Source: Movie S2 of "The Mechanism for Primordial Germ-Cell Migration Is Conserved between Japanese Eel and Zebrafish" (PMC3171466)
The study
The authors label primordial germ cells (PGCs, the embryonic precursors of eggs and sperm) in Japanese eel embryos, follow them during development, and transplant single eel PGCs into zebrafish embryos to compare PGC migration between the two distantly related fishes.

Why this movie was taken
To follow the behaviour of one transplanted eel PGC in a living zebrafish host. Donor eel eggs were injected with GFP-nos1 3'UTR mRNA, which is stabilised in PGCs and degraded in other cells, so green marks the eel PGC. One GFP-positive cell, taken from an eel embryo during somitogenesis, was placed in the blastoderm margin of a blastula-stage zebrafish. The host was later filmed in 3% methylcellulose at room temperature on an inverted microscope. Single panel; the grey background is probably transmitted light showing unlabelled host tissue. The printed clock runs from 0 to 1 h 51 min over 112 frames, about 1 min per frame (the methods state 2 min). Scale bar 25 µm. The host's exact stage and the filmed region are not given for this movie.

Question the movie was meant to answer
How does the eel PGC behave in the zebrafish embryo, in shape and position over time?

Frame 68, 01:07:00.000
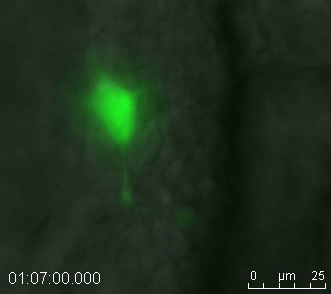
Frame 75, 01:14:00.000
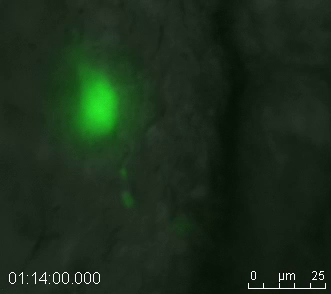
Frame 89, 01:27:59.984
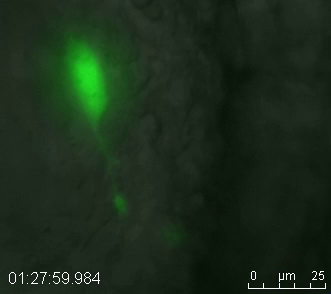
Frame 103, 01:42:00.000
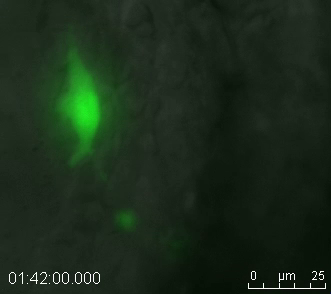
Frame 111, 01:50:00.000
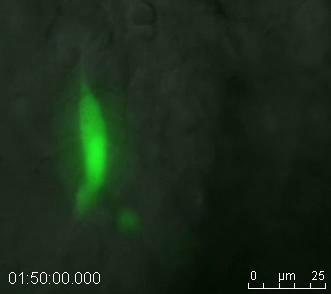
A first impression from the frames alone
The foot acts as a strain gauge: pulled toward the cell, then relaxing before the cell reverses. Frames: relative to the patch, the foot moves roughly 5-6 µm toward the PGC between about 1:14 and 1:22. By about 1:28-1:35 most of this shift is lost, although the body continues outward until about 1:32. The thread is straight from 1:21, yet the foot rounds up while the cell-to-foot distance is greatest. Inference: an attached cell pulled on a compliant anchor, then the thread slipped, lengthened or lost tension before polarity flipped. This would allow rear force in a crawling PGC to be estimated without a force sensor. The fuzzy patch and a side branch on the foot limit the estimate.

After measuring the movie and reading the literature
Germ-cell tail foot is refilled, not stretched
In one filmed germ cell, a small blob left on a trailing thread moved a few micrometres toward the cell, but mostly while the cell was coming back and extending into it, so the movement cannot be read as a gauge of pulling force.

The decisive test of the first reader's idea, cutting the thread and measuring recoil, cannot be run on this movie. Everything below rests on one cell and one event; neither other movie resolves such a structure in the frames viewed (0 of 2).

A transplanted eel germ cell in a zebrafish embryo trails a thin thread ending in a green blob, the foot. The first reader saw the foot drawn toward the cell and then slip back, and took it for a compliant anchor recording rear pull.

The rise is real as a number: about 5-6 µm against the old patch, and against host tissue 2.4 µm by frame 77, 3.4 by frame 79 and 5.6 at frame 83, with jitter about 0.3 µm.

Its timing does not fit a pull. From frame 75 to 79 the body approaches by 4.2 µm while the foot gains 3.4 µm (r = -0.97). In those minutes a broad protrusion runs from the cell rear down the thread to the foot. The foot is then 1.5-1.8 times brighter in fixed discs, with the neighbouring patch unchanged. Over the next 18 µm of separation the foot shows no net further pull (-0.6 µm).

Several measurements favour some pulling or trouble my reading. Before frame 75 the foot moved 2.4 µm toward a receding cell (r = 0.84), and it gained 1.2 µm in 79-84. Its outer edge shifted about 3 µm, so filling from the near side is not the whole story. Foot brightness dips at frame 85 without explanation. All four host references show some fall between frames 83 and 93 (1.7-3.3 µm), but by frame 103 they disagree by 4.3 µm: left tissue says the foot stayed, right tissue says it mostly returned. The relaxation therefore depends on the reference.

My reading, about 65% likely for the main step, is that the rear re-protruded along its thread and remodelled the foot. Contact and cytoplasm delivery are inferred from projection. A 1-2 µm pull remains possible. Without a conserved marker, stiffness or recoil, no force can be read, and the figure and movie scale bars appear to conflict about 2.5-fold.

The paper reports only a filopodium-like process and active movement; Fig. 3A arrows it, and Figs 2 and 4 and Table 3 add nothing on the foot. The nearest opened work is cytoplasmic flow into germ-cell blebs (PMC6391022); swelling retraction fibres are next (PMC9950420). What is left is a single, mildly interesting refilled foot.

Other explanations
1. Compliant anchor pulled by the cell (first reader). For: foot +2.4 µm in frames 67-75 as the cell recedes (r = 0.84); +1.2 µm in 79-84; partial fall 83-93 in all host references. Against: the main step has the opposite sign (r = -0.97); no net rise as body-foot distance goes from 28 to 46 µm; marker signal not constant. The fall from 83 comes before the body reverses, which a simple elastic anchor on an intact taut thread does not predict; thread slip could. As main cause of the 75-83 shift about 12%; as a component of 1-2 µm about 40%.
2. Host tissue flow or shear. For: left and right references differ by up to 4.3 µm at frame 103. Against: all sets agree on +2.3 to +2.6 µm at 77. About 8% for the rise, but it decides how much 'relaxation' one reports.
3. Focus or depth change. For: widefield, fuzzy patch. Against: larger discs gain more than small, patch and total green flat. About 7%.
4. Active shortening of the old foot, or its replacement by a new tip. Fits the distal-edge shift and side branch; about 8% as main cause.

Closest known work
Nearest: PMC6391022 (opened by passages): in zebrafish germ cells cytoplasm moves from the body into an inflating bleb while other parts retract. Same: material redistributed into a protrusion. Differs: blebs over seconds, no trailing thread. Left as new: one eel cell whose rear re-protrudes along a trailing thread and whose foot is brighter afterwards.
PMC9950420 (opened by passages): retraction fibres swell locally, started by tension jumps in a model system, growing to microns. Differs: cultured cells and tubes; here growth follows a visible protrusion. A tension-driven swelling is not excluded.
PMC7588466 (opened by passages): E-cadherin couples germ-cell actin to neighbours; blebs can form at the myosin-rich rear. Differs: no thread or foot.
PMC6863396 (opened by passages): membrane tension and rear retraction in 3D matrix. Differs: no foot as a gauge.
PMC12409985 (opened by passages): mouse germ cells with long thin protrusions; no rear-foot mechanics in those passages.
PMC10110502 (opened; searched words not found). PMC3863412 (abstract only): Xenopus germ-cell force spectroscopy.

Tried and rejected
Single-window host registration failed (no valid pixels). Individual landmark tracks diverged, so a forward-backward-checked median was used, repeated with four regions and two frame strides. The adaptive-outline brightness ratio of 2.5 was overstated: fixed discs give 1.5-1.8. Frame 78's centroid is affected by a side branch. The lowest-pixel rear position is unreliable once the protrusion merges, so body centroid is the main distance. Searches for in vivo tail strain, recoil, or cells re-entering a trailing fibre gave no direct match in the titles and openings returned.

